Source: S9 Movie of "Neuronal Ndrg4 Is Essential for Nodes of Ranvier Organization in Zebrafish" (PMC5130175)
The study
The authors ask which neuronal factors organise sodium channel clusters at nodes of Ranvier along the posterior lateral line nerve. They manipulate ndrg4 and snap25 (encoding a t-SNARE protein of the vesicle docking and fusion machinery) and examine nerves, myelin, vesicles and larval movement.

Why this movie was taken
It is a specificity control for the snap25 knockdown. The embryo was co-injected with a 5'UTR morpholino against snap25a and b (0.6 pmole) and snap25b mRNA (300 pg), then tested for touch-evoked movement at 3 days post fertilization, at room temperature. Separate movies show untreated and morpholino-only larvae. This is a single-panel greyscale stereomicroscope recording of a whole larva, with no fluorescent marker. The paper does not name the dark tapered object entering from below; it is presumably the tool used to touch the larva. No clock or scale bar is visible in the frames supplied, and frame interval and scale are not stated. The file has 22 frames, only about 6 distinct.

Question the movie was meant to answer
How does a larva given both snap25 morpholino and snap25b mRNA behave when touched?

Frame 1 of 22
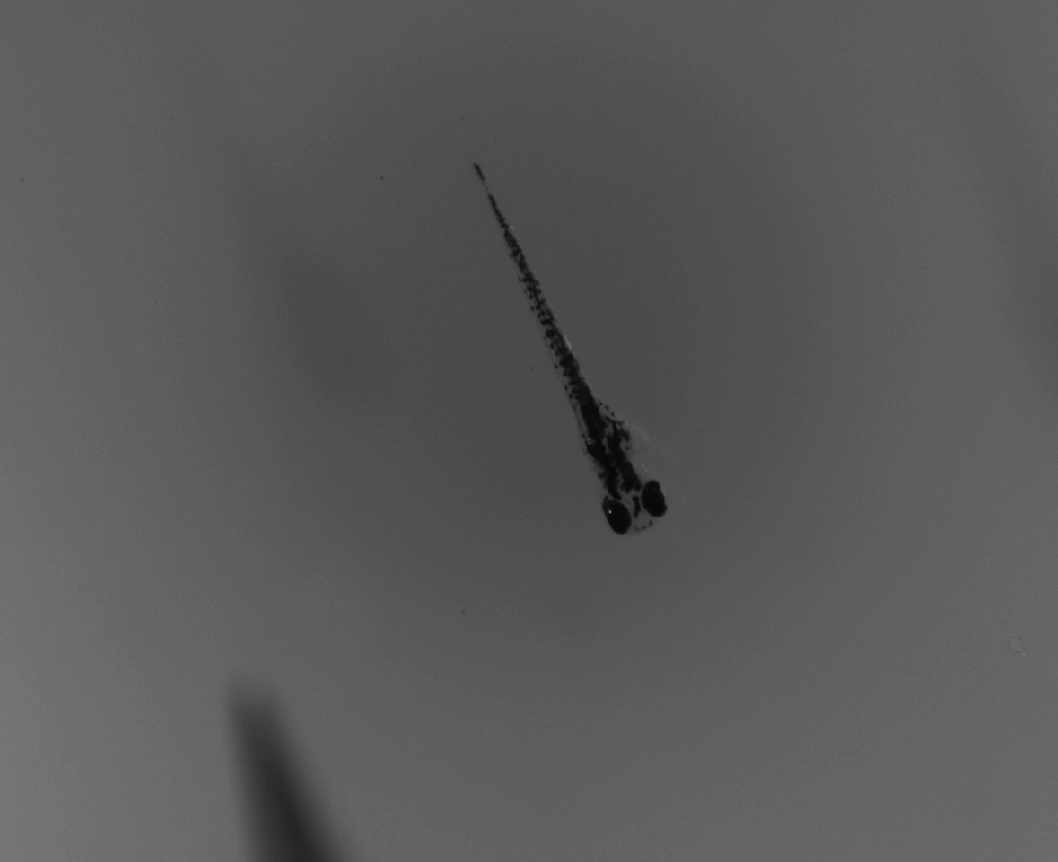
The larva is at rest, its touch-escape circuit not yet challenged: the trunk and tail lie straight behind the head, with no bend that would betray contraction on one side, and the blurred tool is still well away from the body. In zebrafish of this age, touch excites trigeminal neurons in the head or Rohon-Beard neurons in the trunk and tail. They drive hindbrain reticulospinal cells, including the Mauthner cell, and spinal circuits, whose motor neurons contract one side of the trunk muscle before alternating swimming begins.

Each chemical synapse in that chain, up to acetylcholine release onto muscle, needs vesicles to fuse, and SNAP25 is a core t-SNARE in that step. The morpholino should block translation of endogenous snap25a and b, while the injected snap25b mRNA, presumably lacking the target 5'UTR, resupplies the protein. A vigorous response would therefore argue that the knockdown's movement defect comes from losing Snap25.

The body plan looks broadly normal, with a straight axis, two large pigmented eyes on either side of the head and melanophores along the back, seen roughly from above. Gross deformity is thus unlikely to limit swimming, but one still frame cannot show whether the circuit works.

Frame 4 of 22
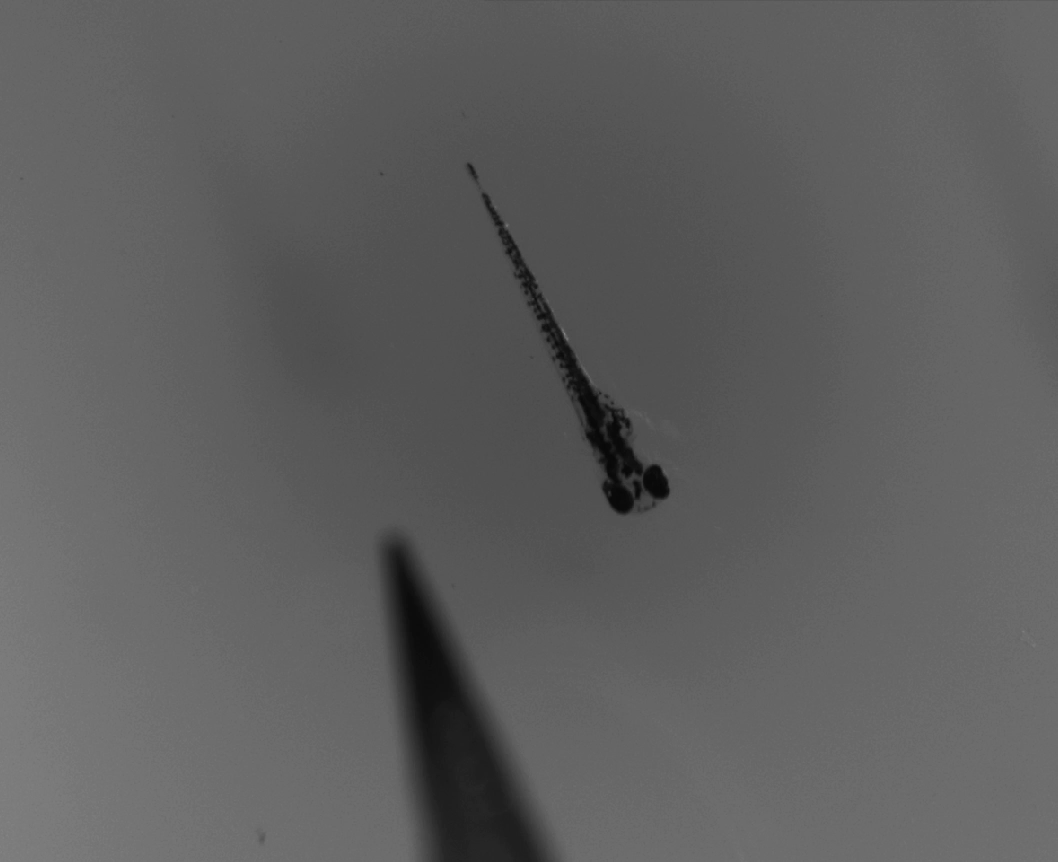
The larva has not launched an escape: its trunk and tail are still straight, with no one-sided bend from a muscle contraction, although the tool has closed to about half a body length. The gap means trigeminal and Rohon-Beard endings have probably not been touched, so this stillness says nothing yet about whether synaptic transmission was rescued.

The head appears about a twentieth of a body length nearer the tail, but particles beside and beyond the head are displaced in the same direction, so this is not evidence of swimming. Water disturbed by the tool, or bending of light at a disturbed water surface, could shift them together. The tail tip has gone a few hundredths of a body length sideways while the particle nearest it hardly moved sideways, and the pigment pattern suggests a slight roll. That part is probably a small passive tilt, though a weak postural adjustment cannot be excluded. The approaching tool could also supply visual or lateral-line cues, but the larva shows no overt escape to them here, which would make a later bend at contact easier to attribute to touch.

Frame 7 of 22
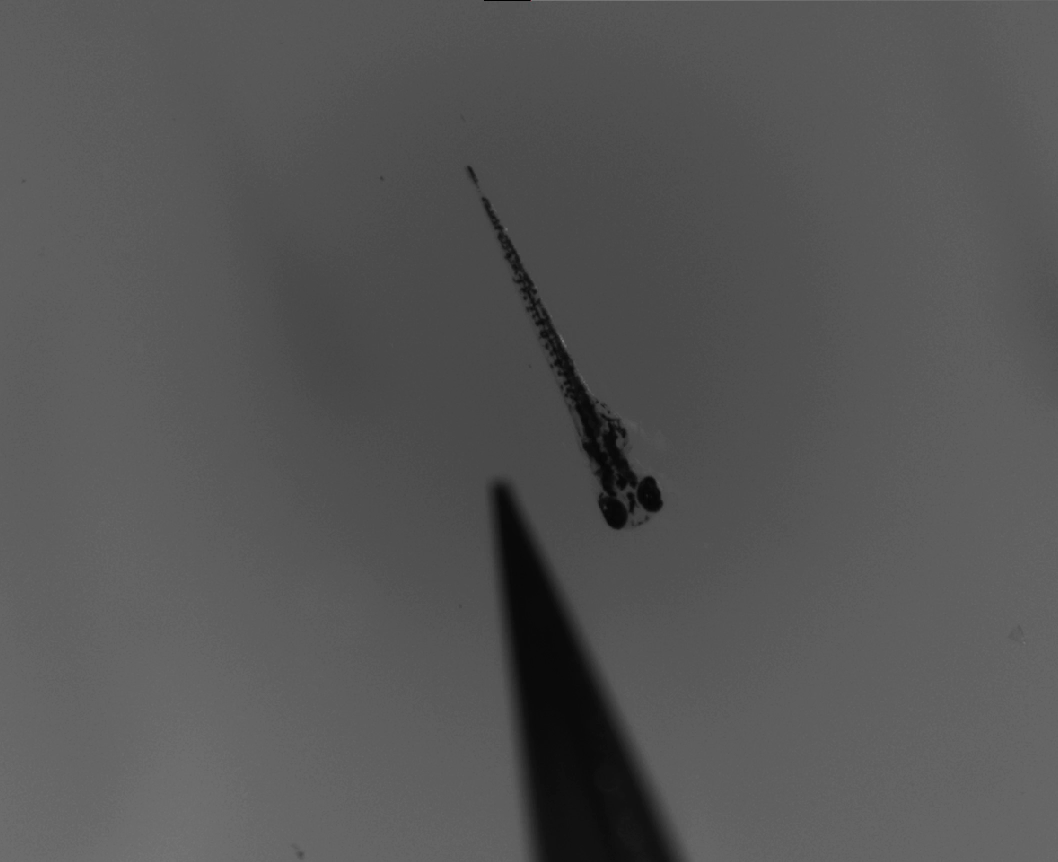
The larva still holds a quiet, unbent posture, so its escape circuit has not visibly fired. Trunk and tail remain straight from the head to the tail tip, with no C-shaped bend that would show the muscle of one side contracting ahead of the other. The tool tip now lies beside the head, sharper and so nearer the larva's depth, but about a fifth of a body length still separates it from the skin, and its shaft is only slightly closer to the eye. The touch endings have therefore probably not been deformed yet, and the stillness cannot be scored as a failure of Snap25-dependent transmission.

The head has returned almost to where it was at the start, and the nearby particles have largely returned as well. Such a shared, reversible shift fits a passing disturbance of the water or its surface better than a turn made by the larva. An escape turn would normally carry the head away from a threat and bend the trunk strongly. Whether the mRNA restored the response remains untested.

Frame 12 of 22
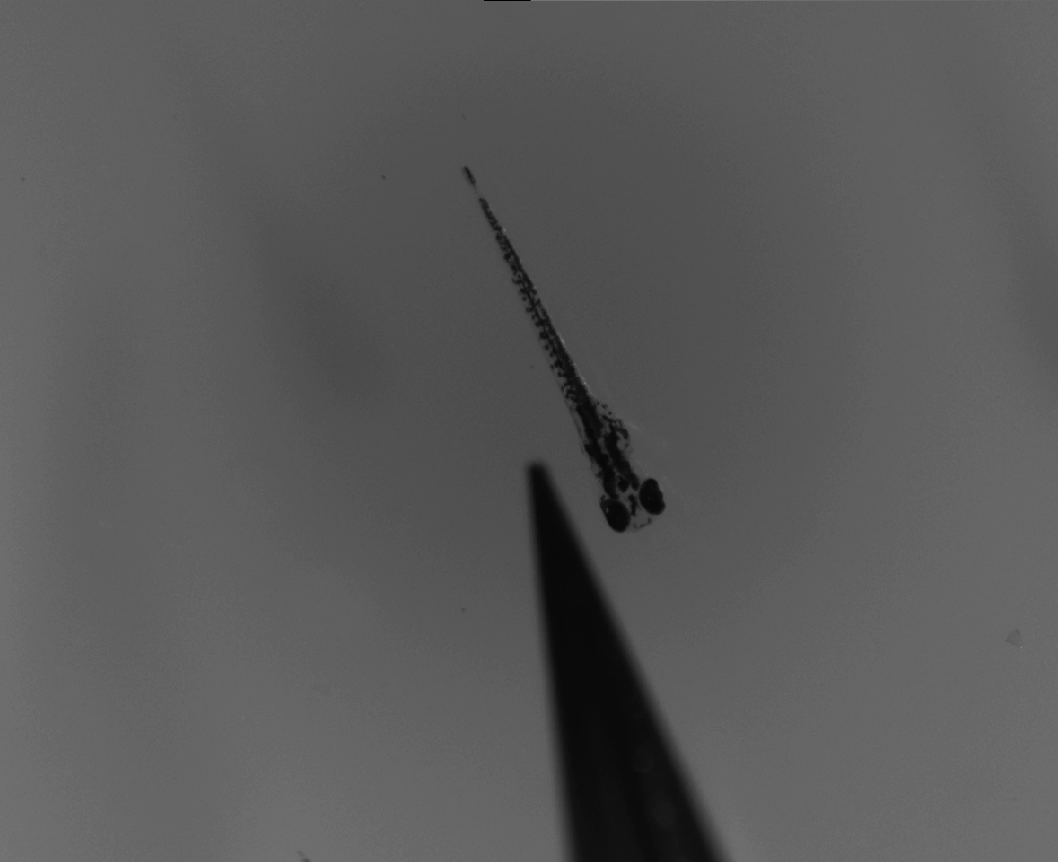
The larva stays quiescent: trunk and tail are still straight, and head and tail tip have moved by less than a hundredth of a body length. Neither the trunk muscle nor the motor circuit driving it shows any sign of having been recruited.

The tool has roughly halved its distance. Its tip lies about a tenth of a body length from the skin behind the head, and its shaft is slightly closer still to the eye on that side. Contact at the eye or head would probably excite trigeminal endings; contact slightly further back, on the trunk, would reach Rohon-Beard endings. A gap is still visible and the tool is not yet sharp at the larva's depth, so these mechanosensory endings have probably not been deformed.

The continued quiet despite a close, moving object suggests that visual or water-flow cues have not brought the escape circuit to threshold. Untreated larvae in a companion recording also stay put while the tool comes near, so this quiet is not in itself a sign of impaired transmission. This gives a calm baseline, but still no test of whether snap25b mRNA restored transmission.

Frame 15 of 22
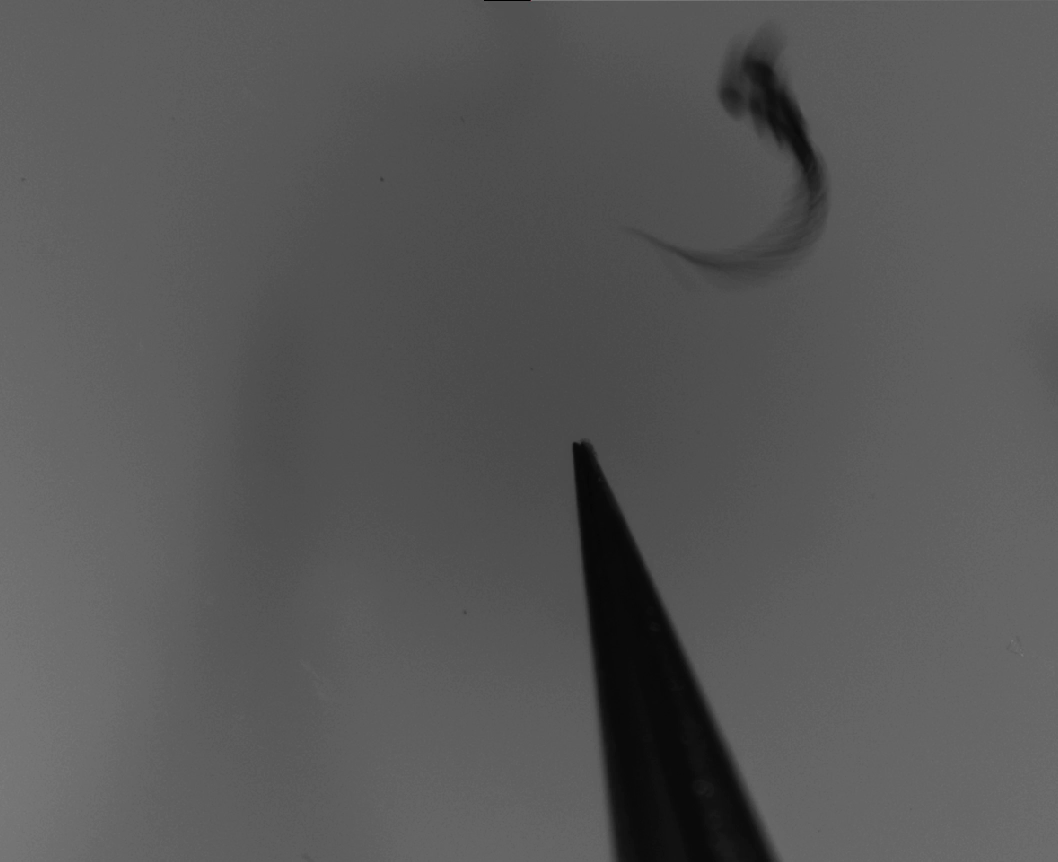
The larva's escape circuit has now fired: trunk and tail are thrown into a deep one-sided curve, the head has travelled a little over a body length, and the heading has nearly reversed, carrying it away from the tool. Water particles stayed almost in place, so this is active swimming, not drift.

The tool, now sharp at the depth where the larva had been, overlaps its former outline from the eye back to the front of the trunk. Contact probably excited trigeminal or rostral Rohon-Beard endings, although the touch itself is not seen and the tool may have advanced further after the larva left. The curve is concave on the side that had faced away from the tool, as expected of muscle contracting opposite the touch; needle touch in other zebrafish larvae makes them turn to the opposite side (PMC4904276). A first C-bend mainly turns a larva on the spot, whereas here the whole body has moved about three quarters of its length, so this is more likely a later tail stroke. Latency and speed cannot be calculated.

Motor neurons must be releasing transmitter well enough for a strong contraction, as expected if snap25b mRNA restored vesicle fusion; central relays may be helped by electrical coupling, since larval spinal locomotor circuits contain mixed synapses (PMC9514842). A morpholino-only larva in a companion recording also bends after touch, so the bend alone does not prove rescue. Incomplete knockdown could look the same.

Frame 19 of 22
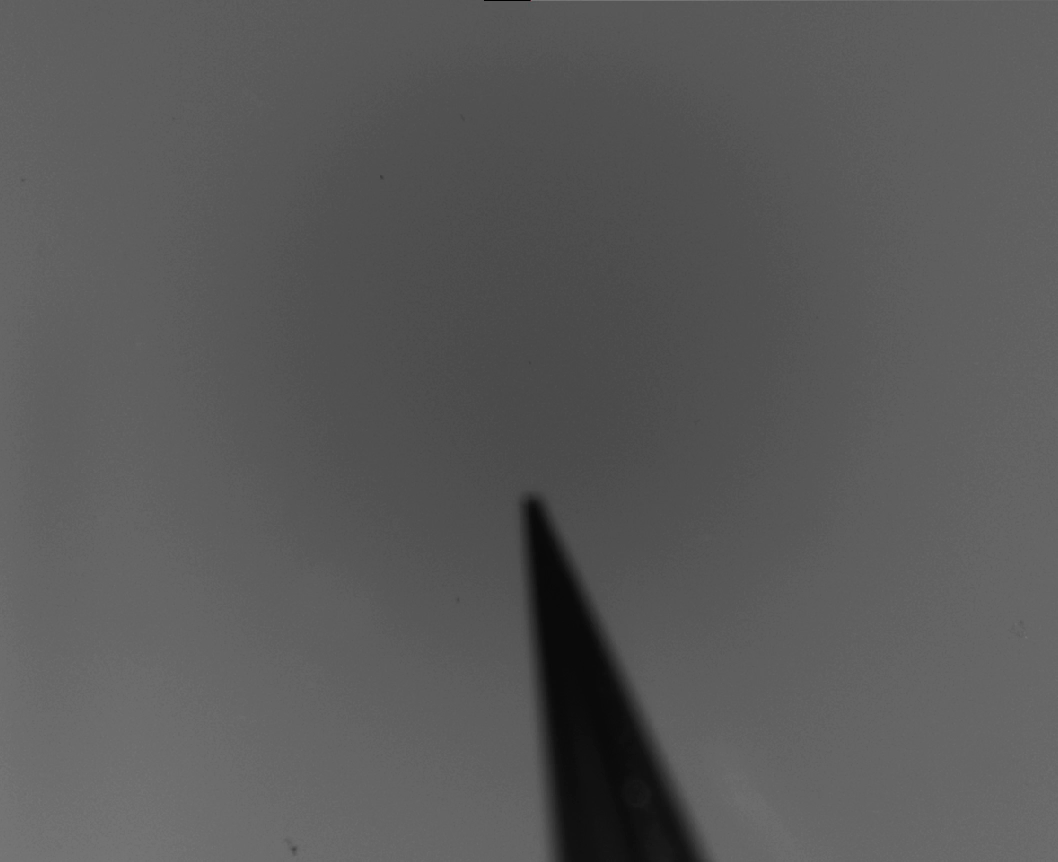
The larva's escape has gone beyond a turn into swimming that carried it out of view: no part of the body remains, whereas the image before this one showed it deeply curved. The preceding frames repeat that image, so the time between the two is unknown. Particles in the water have barely moved, so a current did not sweep it away. Clearing even the nearest edge took roughly another body length. Larvae this small lose speed quickly to drag once they stop beating, so coasting alone is unlikely to explain it. Spinal circuits probably kept driving alternating contractions of left and right trunk muscle, although the exit and its tail beats were not captured.

Such a bout needs motor neurons to release acetylcholine repeatedly, so vesicle fusion seems to be sustained over several cycles, as expected if snap25b mRNA replaced the missing protein. Untreated larvae in a companion recording likewise swim out of view after touch. A morpholino-only larva stays put under the tool, then bends and moves only about a body length, remaining in view. This larva therefore looks more like the untreated ones. Incomplete knockdown remains possible, and one larva's swimming cannot reveal whether its nodal sodium channel clusters were restored.

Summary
A touch-escape circuit links skin mechanosensory neurons to hindbrain and spinal motor networks, then to trunk muscle. Its chemical synapses use SNAP25-dependent vesicle fusion. In frames 1–12, the larva kept its trunk and tail straight as the tool approached to within about a tenth of a body length. Its head appeared to shift and then returned, together with nearby particles, so this was a disturbance of the water or its surface and not swimming; a slight sideways drift of the tail and a small roll persisted. Between the resting posture at frame 12 and frame 15, the circuit fired. By frame 15, the head had travelled about a body length, the heading had nearly reversed, and trunk and tail were bent deeply toward the side away from the tool, while suspended particles stayed almost in place. The tool overlapped the larva's former outline from eye to front trunk, so touch was the probable trigger, although contact was not captured. By frame 19, the larva had left the field, probably by continued swimming. The file holds six distinct images, repeated, and the frame interval is unknown, so these numbers order events but give no latency, speed or tail-beat frequency.

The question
This larva, given both snap25 morpholino and snap25b mRNA, answers apparent touch with a vigorous turn and active swimming away. Frames 1–12 show the quiet baseline, frame 15 the deep bend and displacement, and frame 19 the empty field. The movie answers the behavioural question clearly for this one animal, though contact and exit went unseen. It answers the specificity question only partly. In the companion recordings, untreated larvae also bend and swim out of view after touch. One morpholino-only larva moves little when touched, and another recorded sequence ends with a bend and a move of about one body length that leaves the larva in view. The double-injected larva is therefore closer to untreated behaviour, which fits the expectation that snap25b restores transmission. Because a morphant can still bend, incomplete knockdown could also contribute, and proof needs matched groups scored blind with SNAP25 measurements. It says nothing about nodal sodium channel clusters.

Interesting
First, the larva ignored a close, moving tool and reacted only around probable contact, and untreated larvae in the companion recording also tolerate a nearby tool. Touch may reach threshold before visual or flow cues do; I am moderately sure, because contact is missing. High-speed video comparing near misses with calibrated touches, with and without lateral-line ablation, would test this.

Second, in frame 15 the end of the tail is about as narrow as at rest, while the middle of the body is blurred to roughly twice its resting width. The tip may have been slowing at a stroke reversal while a bending wave travelled along the body, or it may simply have been drawn lengthwise along its own path. I have low confidence from one blurred exposure; midline tracking at about 1,000 frames per second would separate these and show any left–right weakness.

Third, a strong response at 3 days suggests that early-injected snap25b mRNA left enough protein, and that this paralogue alone may suffice for escape. Confidence is low, because residual snap25a or b could contribute: the morpholino-only larva's weak bend shows that some transmission can survive. Western blots over days, a snap25a-only rescue and snap25a/b double mutants given snap25b would separate these explanations.

